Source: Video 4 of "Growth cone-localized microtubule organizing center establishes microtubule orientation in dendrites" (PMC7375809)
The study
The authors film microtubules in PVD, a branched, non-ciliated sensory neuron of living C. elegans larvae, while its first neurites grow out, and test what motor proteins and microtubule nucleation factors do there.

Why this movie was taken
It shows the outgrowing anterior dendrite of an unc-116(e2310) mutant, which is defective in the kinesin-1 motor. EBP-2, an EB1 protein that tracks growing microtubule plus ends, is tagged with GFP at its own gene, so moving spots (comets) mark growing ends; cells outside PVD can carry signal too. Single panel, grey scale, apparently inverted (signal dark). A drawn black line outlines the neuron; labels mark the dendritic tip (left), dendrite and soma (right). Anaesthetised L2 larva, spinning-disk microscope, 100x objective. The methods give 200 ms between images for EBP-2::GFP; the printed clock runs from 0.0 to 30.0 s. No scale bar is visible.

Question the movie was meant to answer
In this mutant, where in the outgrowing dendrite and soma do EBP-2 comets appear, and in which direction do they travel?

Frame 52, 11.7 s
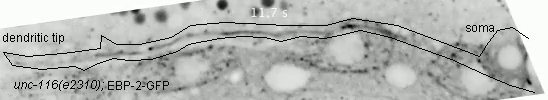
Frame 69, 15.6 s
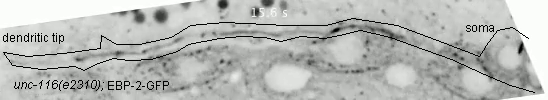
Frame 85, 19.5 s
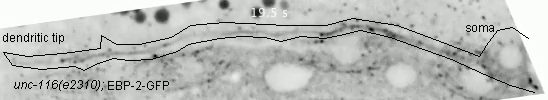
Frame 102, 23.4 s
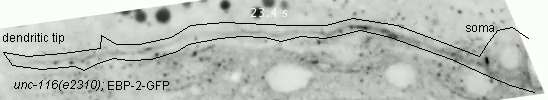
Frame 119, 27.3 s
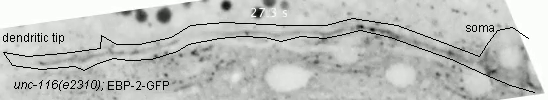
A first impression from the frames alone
Two successive tipward comets slow, speed up and disappear at nearly the same places. Seen: the small comet creeps and dims from about 12.6 to 15 s. Where its line meets the distal streak it brightens, speeds up, and is lost at about 18.6 s. About 9 s later the next comet, from the midway streak, slows and blurs at about 24 s close to the same place. It then brightens and jumps ahead along the same stretch, stalls near where the first was lost, and fades by 27-28 s. A nearly still spot already sat near that end point at about 9-12 s. Known: growth rate and catastrophe can be changed locally by lattice contacts, MAPs and obstacles. Inference: growth here may depend on position, slow across a gap in the bundle, faster once the end contacts an existing bundle, and ended at a fixed site such as another microtubule's end or a cortical or organelle contact. Two passages only, judged by eye.

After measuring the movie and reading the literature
Two growing microtubule ends stall at matching places
In one mutant worm dendrite, two of two growing microtubule ends followed past one spot within 30 seconds slowed there, sped up and stopped about 1.5 micrometres further on, but later ends mostly passed without slowing, so the place is at most a temporary obstacle and chance is not excluded.

Three things limit this finding. No tubulin or minus-end marker was filmed, so its cause cannot be tested. In the paper's own longer kymograph most later comets cross the place without a clear stall. And it rests on two comets in one dendrite, chosen after the fact.

Within those limits the first reader's description holds. I removed duplicate frames and tracked both comets. The first slows from about 0.31 to 0.10 um/s at pixel 148-145, runs at about 0.55 um/s and stops at pixel 134. The second, about 8-9 s later, slows more briefly to about 0.17 um/s at pixel 150-148, runs at about 0.68 um/s and stops at pixel 133-134. So 2 of 2 comets agree within about 1.5 pixels at both places. Micrometres are inferred from the scale bar of Figure 4A.

The images show where this happens. The first comet halts where a proximal EBP-2 line ends, next to a dim stretch; it then shifts sideways to a distal line, brightens and accelerates. A faint still spot recurs at the stop. A plus end reaching a break between staggered tracks would look like this, but that is inference.

Is it chance? Slow episodes are common: all 4 tracks measured have them, at several places. If stalls and stops fell at random, a match of both would occur in about 0.5-3% of pairs, before allowing for the choice of this pair. Across the whole shared path the two profiles do not match (r=0.34, P=0.14). Chance therefore stays a strong rival.

Is it optical? Drift is small. A signal step at 12-14.5 s overlaps the first comet's dimming, but the second was not slow then. Figure 4A, about 85 s of the same recording, shows later comets dimming over the same stretch, so the dimming may be focus or bending. They mostly keep their slope, which argues against projection as the cause of the slowing and equally against a lasting obstacle. About two of six later tracks end near the same stop (by eye). Three other movies show no clear repeat.

The paper plots these tracks but uses them for polarity, and reports pauses only at the dendrite tip. Its other figures of this mutant do not address the site. Pausing and catastrophe on contact with another microtubule are established in plants, and breaks between microtubules in worm axons.

The observation is real; a local and temporary cause is the best single reading at about 40%. It is a modest example of a known kind.

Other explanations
1. Chance alignment of ordinary stop-and-go growth: about 35%. For: 4 of 4 tracks have slow episodes at various places; profiles not significantly correlated; later comets mostly do not stall. Against: a matched stall and stop has P about 0.005-0.033 in a simple model (not corrected for choosing the pair), and about 2 of 6 later tracks end near the same stop.

2. Geometry or focus (neurite bending out of plane): about 20% as the whole explanation, and likely for the dimming. For: later comets dim over the same stretch; signal step at 12-14.5 s. Against: it predicts slowing of every comet, which is not seen; near-stop followed by a faster run is hard to get by projection.

3. Drift or duplicated frames: under 2%. Duplicates removed, drift small.

4. Motor-driven microtubule sliding adding to tip speed: about 3%. Cannot be tested without lattice marks.

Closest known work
- PMC4715342 (opened), nearest in mechanism: plant cortical microtubules often pause then undergo catastrophe on meeting another microtubule, or bundle along it at shallow angles. Same kind of behaviour; there the contacts are visible, here they are inferred. What is left as new: one mid-shaft place in one neuron where two successive ends show slow-fast-stop.
- PMC7375809 (source, opened): plots these tracks in Fig. 4A and reports pauses at the dendrite tip; does not mention this site or sequence.
- PMC5399302 (opened): dynein locally suppresses plus-end growth at the C. elegans DA9 dendrite tip; a region, not a sub-micrometre site.
- PMC9550224 (opened): catastrophe rate depends on position in fly axons while growth speed varies little; a gradient.
- PMC7873188 (opened): C. elegans axon vesicles pause at fixed microtubule ends, and axonal microtubules have breaks; supports the geometry, but concerns cargo.
- PMC3591006 (abstract only): kinesin-1 sets dendrite polarity.

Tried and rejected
- Drift, duplicate frames, and a focus step as sole causes.
- Position-dependence along the whole path: profiles not matched.
- A permanent obstacle: most later comets in Fig. 4A cross without a clear stall.
- Stalling as special to this place: 4 of 4 tracks stall somewhere.
- Repeats in videos 1, 3, 5: 0 of 3 clear.
- Digitising Fig. 4A: not possible with the tools, so it was read by eye.

